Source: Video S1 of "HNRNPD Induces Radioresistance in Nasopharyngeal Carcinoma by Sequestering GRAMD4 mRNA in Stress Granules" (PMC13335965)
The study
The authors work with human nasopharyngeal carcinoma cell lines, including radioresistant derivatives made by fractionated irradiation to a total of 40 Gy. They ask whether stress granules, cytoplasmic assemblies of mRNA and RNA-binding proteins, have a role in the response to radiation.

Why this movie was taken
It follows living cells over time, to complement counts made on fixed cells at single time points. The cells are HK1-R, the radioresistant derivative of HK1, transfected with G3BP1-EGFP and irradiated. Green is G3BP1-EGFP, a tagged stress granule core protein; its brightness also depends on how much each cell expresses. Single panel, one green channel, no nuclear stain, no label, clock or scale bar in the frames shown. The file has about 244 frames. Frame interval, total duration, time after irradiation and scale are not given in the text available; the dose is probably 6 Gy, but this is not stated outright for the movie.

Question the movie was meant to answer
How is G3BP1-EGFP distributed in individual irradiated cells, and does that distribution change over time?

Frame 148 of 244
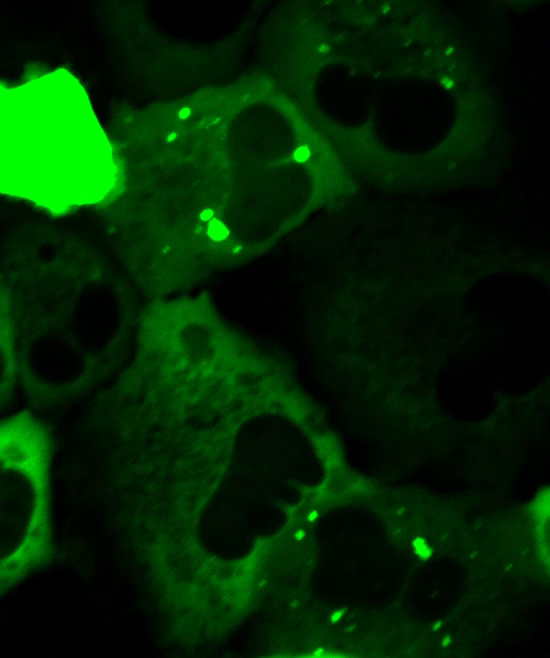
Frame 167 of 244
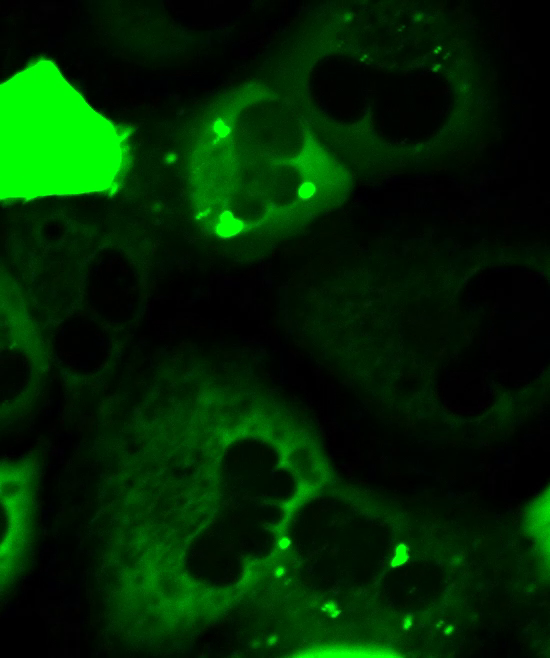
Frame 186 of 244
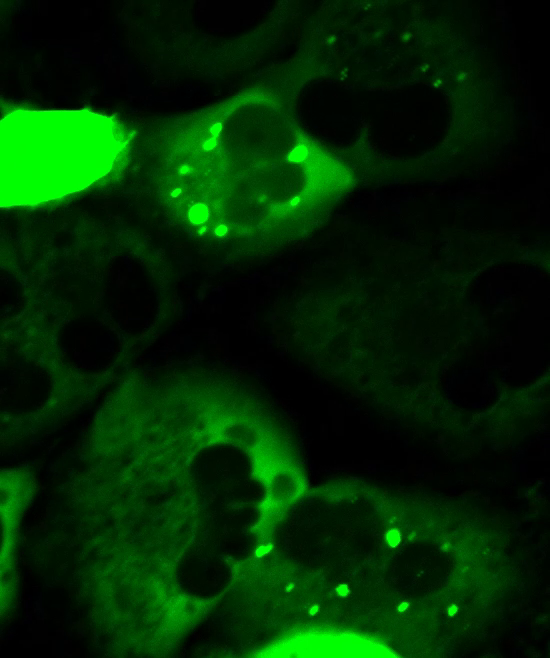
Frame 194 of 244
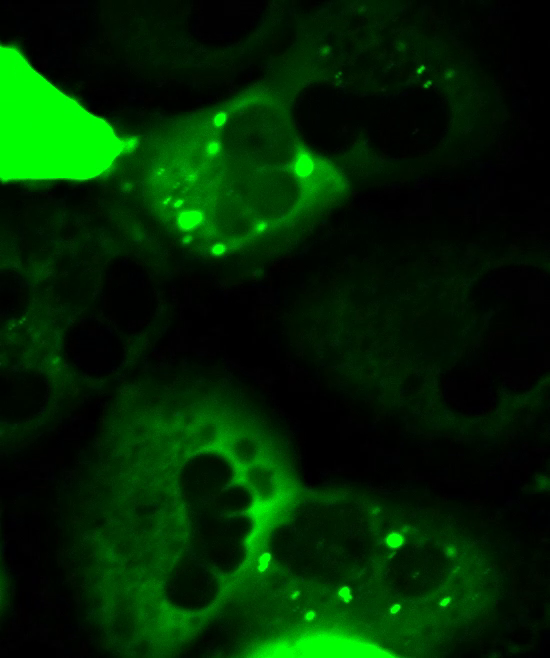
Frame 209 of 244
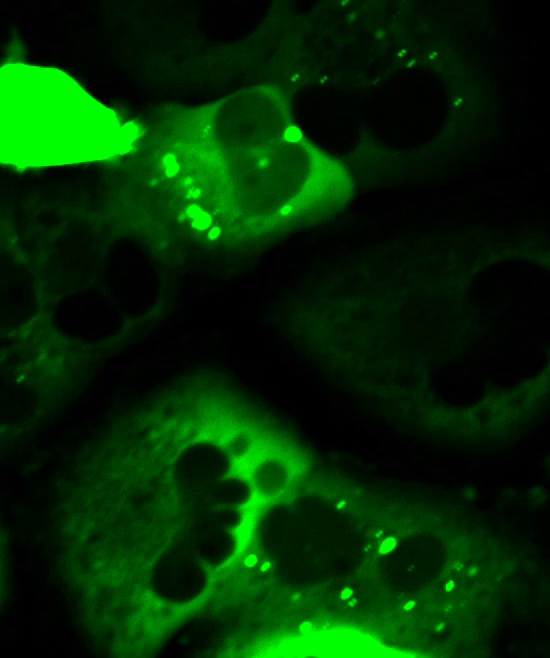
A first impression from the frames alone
Granules touch and separate repeatedly, although earlier ones fused and rounded. Seen: a bent body relaxes to near-round by 98-107, as a liquid-like merger would. Later, pairs stay lobed or part again: above the nucleus at 181-195, and nearest the saturated cell at 209-230. The body at 237-244 is still irregular. Inference: granule surfaces or interiors may have stiffened with age, or cytoplasmic pulling may exceed coalescence. Known: some condensates age toward slower mixing in other systems. Overlap in depth in a single focal plane could mimic docking.

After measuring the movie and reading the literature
Stress granules seem to touch and part repeatedly
In one irradiated cancer cell, a pair of stress granules appears to come together and separate several times without merging, but a single-plane movie cannot prove that they touch or that they stiffen with age.

The deciding tests could not be run. There is no z-stack, no bleaching, no frame interval or scale, and the granules are saturated. Physical contact, stiffness and the parting force are untested.

What is seen: in one cell, a two-lobed granule pair above the nucleus moves together to frame 186 and then opens and closes. Segmentation gives 7 separation episodes to frame 225. Only 3 of the 7 show a gap near cytoplasmic brightness; the other 4 are partial. Identity is weaker after frame 200, because the summed area grows. Two other bodies in the same cell have partners that come and go. So the first reader's joining and parting is there, as a projection.

The contrast with earlier fusion is mixed. An early merged body does become round by 95. It had been elongated on and off since its partners met at 38, with a third granule joining at 72-77. A small granule also parts from a larger one at 28-33, and a late body rounds between 191 and 202. Elongated shapes are commonest at 72-94. These speak against ageing. On the other side, a dumbbell at 35 is oval by 37, rounding followed the third joining by about 18 frames, and concave outlines are rare at 95-134 and much commoner after 135. Granules per frame rise about threefold, so age and crowding cannot be told apart. I did not count every contact and its outcome.

An imaging artefact also exists: faint puncta are stretched along one short diagonal in all five regions tested. It can fake tiny doublets but not pairs 14-30 pixels apart. Overlap in depth is harder to exclude: at 194-195 two bodies 29 pixels apart become one of smaller area than their sum.

My preferred reading, at under even odds, is granules that merge slowly at several ages while the cytoplasm moves them. Depth overlap is the main rival; stiffening with age is possible but less likely.

The paper describes the movie as continuous assembly and disassembly. Its supplement lists fusion and fission among the behaviours followed, and Fig 4 and the S7 legend give them for HNRNPD condensates. I opened Figs 1 and 4 only; S1 and S7 images remain unseen. The nearest opened paper finds live stress granules irregular and viscoelastic; another reports growth by fusion with unchanged core size in prolonged stress. What remains new is small: one pair in one cell that seems to join and part without merging.

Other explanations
(1) Overlap in depth or focal-plane entry without contact. For: single plane; gaps open and close in one frame; a 29 px separation at 194 becomes one body at 195 whose area (158) is less than the two apart (175), as overlap would give, though partial fusion would too; 4 of 7 gaps never clear. Against: the two-lobed object travels as one for about 20 frames (to 186). About 32%.
(2) Stiffening with age (first reader). For: fast early merger at 35-37, near-round body at 95-134, higher low-solidity share after 135. Against: AR>1.5 share highest at 72-94, a parting at 28-33, late rounding at 191-202, crowding confound. About 13%.
(3) True fission, e.g. 225 to 226 (327 px2 to 265 + 172 px2; sphere-equivalent volume agrees within about 11%). Against: already two-lobed at 203-223, and a granule may have entered the plane. About 9%.
(4) Fixed-offset image doubling: shown for faint puncta, wrong scale for the named pairs. About 1%.

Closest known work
Nearest opened: PMC10191439, flicker spectroscopy of live stress granules, mainly arsenite: nonspherical base shape, elastic interface, viscoelastic; large irregular granules postulated to be mature and solid-like. Same: granules that do not behave as simple liquids. Left as new: an apparent repeated join-and-part series of one pair after irradiation.
PMC5014549 (opened): GFP-G3BP1 time-lapse, growth by accretion and fusion; dynamics and core size unchanged in prolonged stress. Differs: arsenite, no undocking in the passages read.
PMC3132543 (opened): review, coalescence and movement need microtubules; disassembly by dissolution rather than breaking apart.
PMC9450892 (opened): live SG kinetics under chemotherapy; no contact analysis in the passages read.
Abstracts only: PMC11788481 and PMC8811844 (arrested coalescence), PMC4522596 (solid-like yeast SGs).

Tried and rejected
Ageing trend by shape per time window: AR and solidity disagree, and crowding confounds both. Image doubling as the cause of the lobes: real but wrong scale. The nearest-neighbour vector test is contaminated by cytoplasmic texture and was used only for direction. Early-body trace failed at 40-48 and 46-63 beside the saturated neighbour; reseeded at 48 with frames 50 and 54 missing at threshold 160. End-on doublet as the reason for the round body at 95-134: unlikely over 40 frames of movement. Lower-right cell shape statistics rest on few large bodies at threshold 160. No systematic count of all contacts with outcome per contact was made, so no early or late rate of merging can be stated. Upper-pair trace unreliable after about 225 and uncertain after 200.

